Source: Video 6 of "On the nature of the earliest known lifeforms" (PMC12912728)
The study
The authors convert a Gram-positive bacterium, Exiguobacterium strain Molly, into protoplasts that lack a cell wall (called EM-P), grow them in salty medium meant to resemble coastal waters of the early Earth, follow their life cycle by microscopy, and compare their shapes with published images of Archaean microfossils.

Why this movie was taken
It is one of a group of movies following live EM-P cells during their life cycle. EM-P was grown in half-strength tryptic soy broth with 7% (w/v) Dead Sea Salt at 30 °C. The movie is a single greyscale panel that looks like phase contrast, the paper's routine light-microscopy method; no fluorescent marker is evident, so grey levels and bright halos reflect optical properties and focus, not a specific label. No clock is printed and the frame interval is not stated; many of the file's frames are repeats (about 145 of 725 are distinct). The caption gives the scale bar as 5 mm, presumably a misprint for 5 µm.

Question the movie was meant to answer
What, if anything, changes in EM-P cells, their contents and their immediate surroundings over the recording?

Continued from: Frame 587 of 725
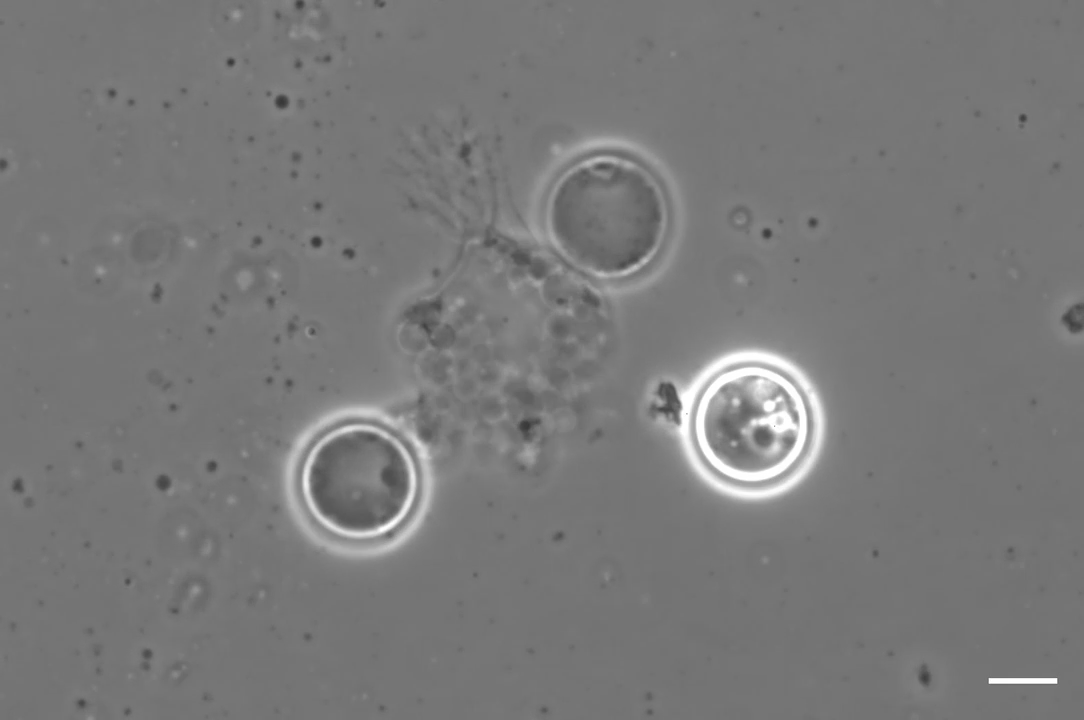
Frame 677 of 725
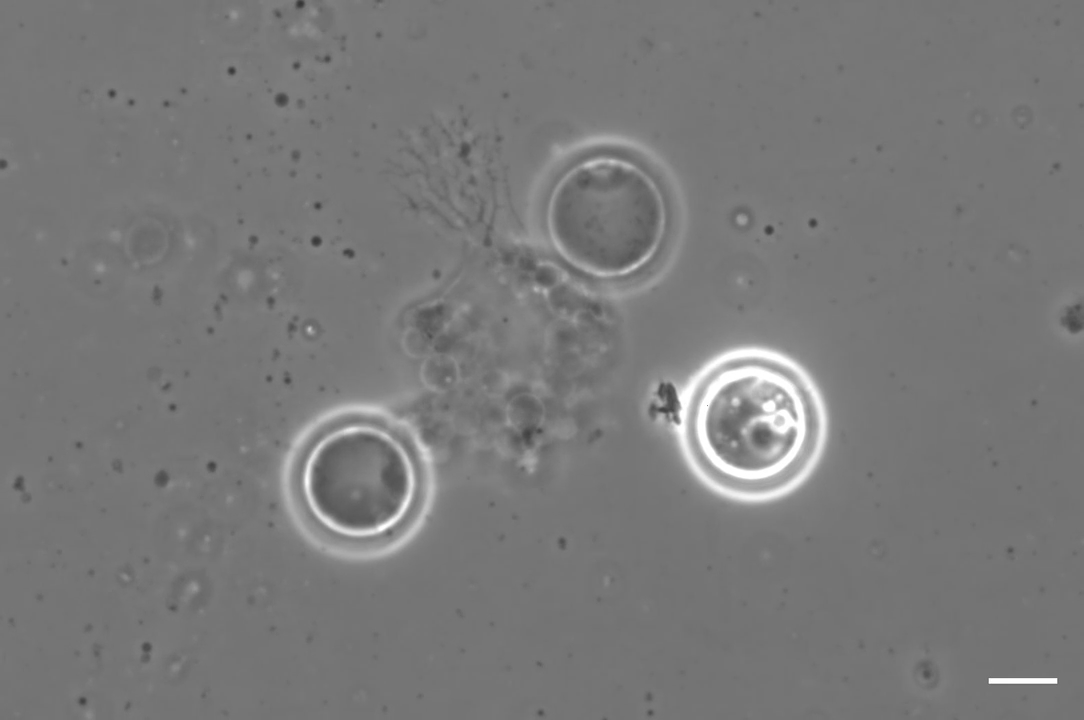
The opened cell is still moving slowly, and its larger compartments remain sealed. The round outline beside the dense clump is visible again in its place, and the clump has much of its earlier shape, so that vesicle's membrane is intact. The free body beside the touching cell keeps changing contrast with focus and shows no fragments.

Dense cytoplasm and vesicles on the flank beside the touching cell slide roughly 0.6 µm toward the open side, without a jump. The shoulder and the dense clump at the leading end move almost as far, about half a micron, while the cluster against the other intact cell moves less than 0.2 µm. That again fits a whole remnant carried forward and swinging about one held corner, rather than an envelope drawing in over a fixed base.

The thread fan does not move with it. It keeps its position relative to particles stuck to the glass, while the dense cytoplasm of the crown begins to pull off the fan's hub, consistent with tethers fixed at their outer ends.

The three intact cells remain closed; their widening halos follow focus. No new release or rupture is visible.

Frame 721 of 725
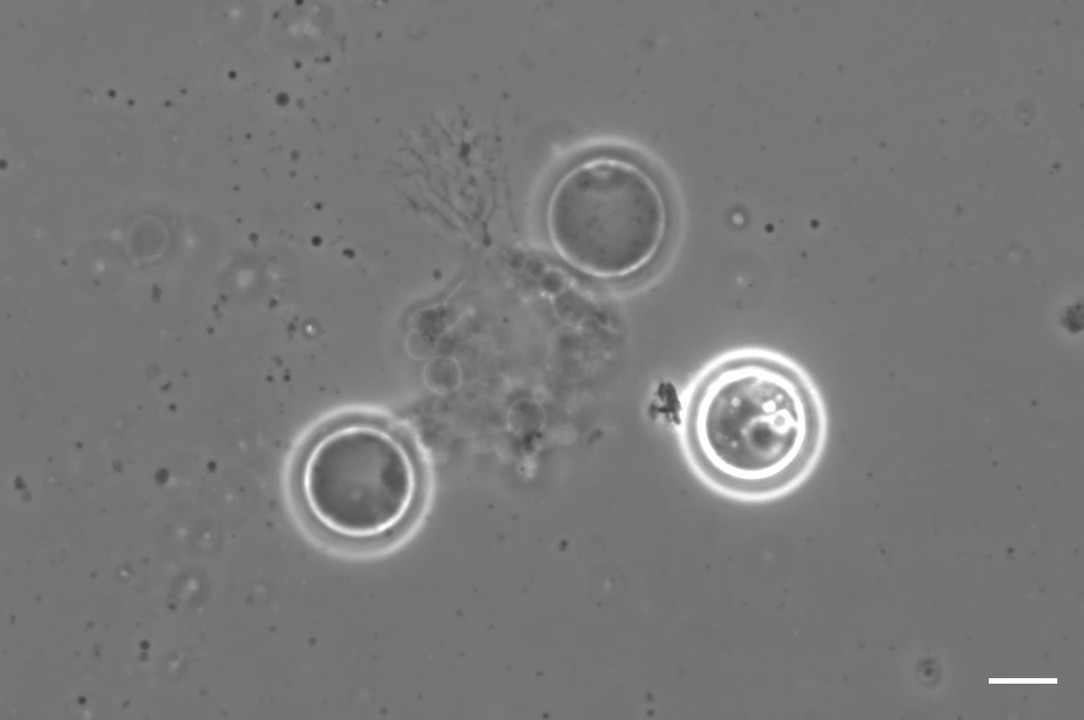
The opened cell is still moving slowly, with one corner held. Over this short interval the dense cytoplasm and vesicles beside the touching cell slide about 0.6 µm toward the open side, the dense clump at the leading end about a third of a micron and the shoulder about a quarter, while the cluster against the other intact cell does not move measurably.

The thread fan stays in place while the crown pulls away, leaving a clearer gap beside its dark hub. The fan is therefore held independently, probably by the substrate, and some tethers may have thinned out of sight or let go. Only a short strand is now clear on the flank between crown and shoulder, but whether the membrane has parted there is uncertain at this focus.

The larger vesicles remain round and separate, and the three intact cells keep their size and contents. Across the recording, then, the remnant was carried and swung gradually away from its anchored threads, changing shape on the way, without a confirmed rupture or vesicle escape; one pair of shoulder compartments may have fused. Whether the granules in its vesicles are viable offspring remains unanswered.

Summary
EM-P cells have no wall, so their membrane and osmotic balance hold their shape. Closed cells stay round, while an opened one is slack and takes the form that its attachments allow.

At frame 1 one cell is already open, exposing a crowd of vesicles. From frames 1 to 541 the remnant moves steadily toward its open side, mostly as a body: the crown travels about 6 µm and the dense clump at the leading end about 5 µm. The cluster against the other intact cell moves only 2.7 µm, so the remnant also pivots by about 10° around that corner. It becomes about 6% shorter along its path and wider across it, with little net compaction, and leaves a fan of threads behind. Because front and rear move together, shrinkage of the envelope is not the main cause. Depth-dependent flow, or an outside pull with uneven anchoring, is more likely; the movie does not report the force.

From frame 577 focus changes dominate the appearance. Slow movement continues to 721, where the fan stands clear of the dense cytoplasm. The three intact cells stay closed throughout. The frame interval is unknown, so I cannot give rates. Sizes assume a 5 µm bar; the bar in Video 5 would make the same cells about 30% smaller.

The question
The movie answers partly. The opened cell changes: it shifts, pivots and deforms while carrying vesicles and dense cytoplasm along (frames 1, 271, 541). The larger vesicles stay sealed, with no confirmed escape or rupture; apparent losses at 581 and 587 were focus effects. Two shoulder compartments become one between about 171 and 261, perhaps by fusion. The intact cells keep their diameters to within about 1% at constant focus, up to 541. In the surroundings, threads become exposed and some free particles drift opposite to the remnant. The opening itself was not recorded here, and Video 5 already begins with this cell open. In related EM-P work, daughter cells bud into hollow vesicles and are freed by rupture (PMC10963365), so the granules inside the vesicles, rather than the vesicles, are the candidate offspring. Their identity and viability remain untested here.

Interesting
1. The threads form a branching, partly beaded fan meeting at a dark hub (721), and the fan stays fixed relative to particles on the glass. In Video 7, of the same cells, a long strand still joins the fan to the remnant as it moves more than 10 µm farther, which favours membrane tethers; that movie's caption calls such strings membrane debris. Branched, anchored retraction fibres of animal cells look similar (PMC11900186), and EM-P lysis also releases DNA (PMC10963365). Membrane and DNA dyes, DNase and a non-stick coverslip would separate these.

2. A dark granule in the largest shoulder vesicle goes from the middle to the wall and then round it (1, 121, 361, 451), while the vesicle stays about 2.8 µm across. It may be a daughter cell or debris loose in a fluid lumen, or the vesicle may roll. DNA and membrane-potential dyes with fast imaging would tell.

3. The intact cell touching the remnant shifts roughly 0.5 µm the same way, while the refractile cell moves slightly the other way and the third about 0.4 µm sideways. Adhesion could transmit the motion, but in Video 7 the same cell moves another 2 µm after a visible gap has opened, so shared local flow, or threads too thin to see, is at least as likely. Tracer beads at several depths would test this.

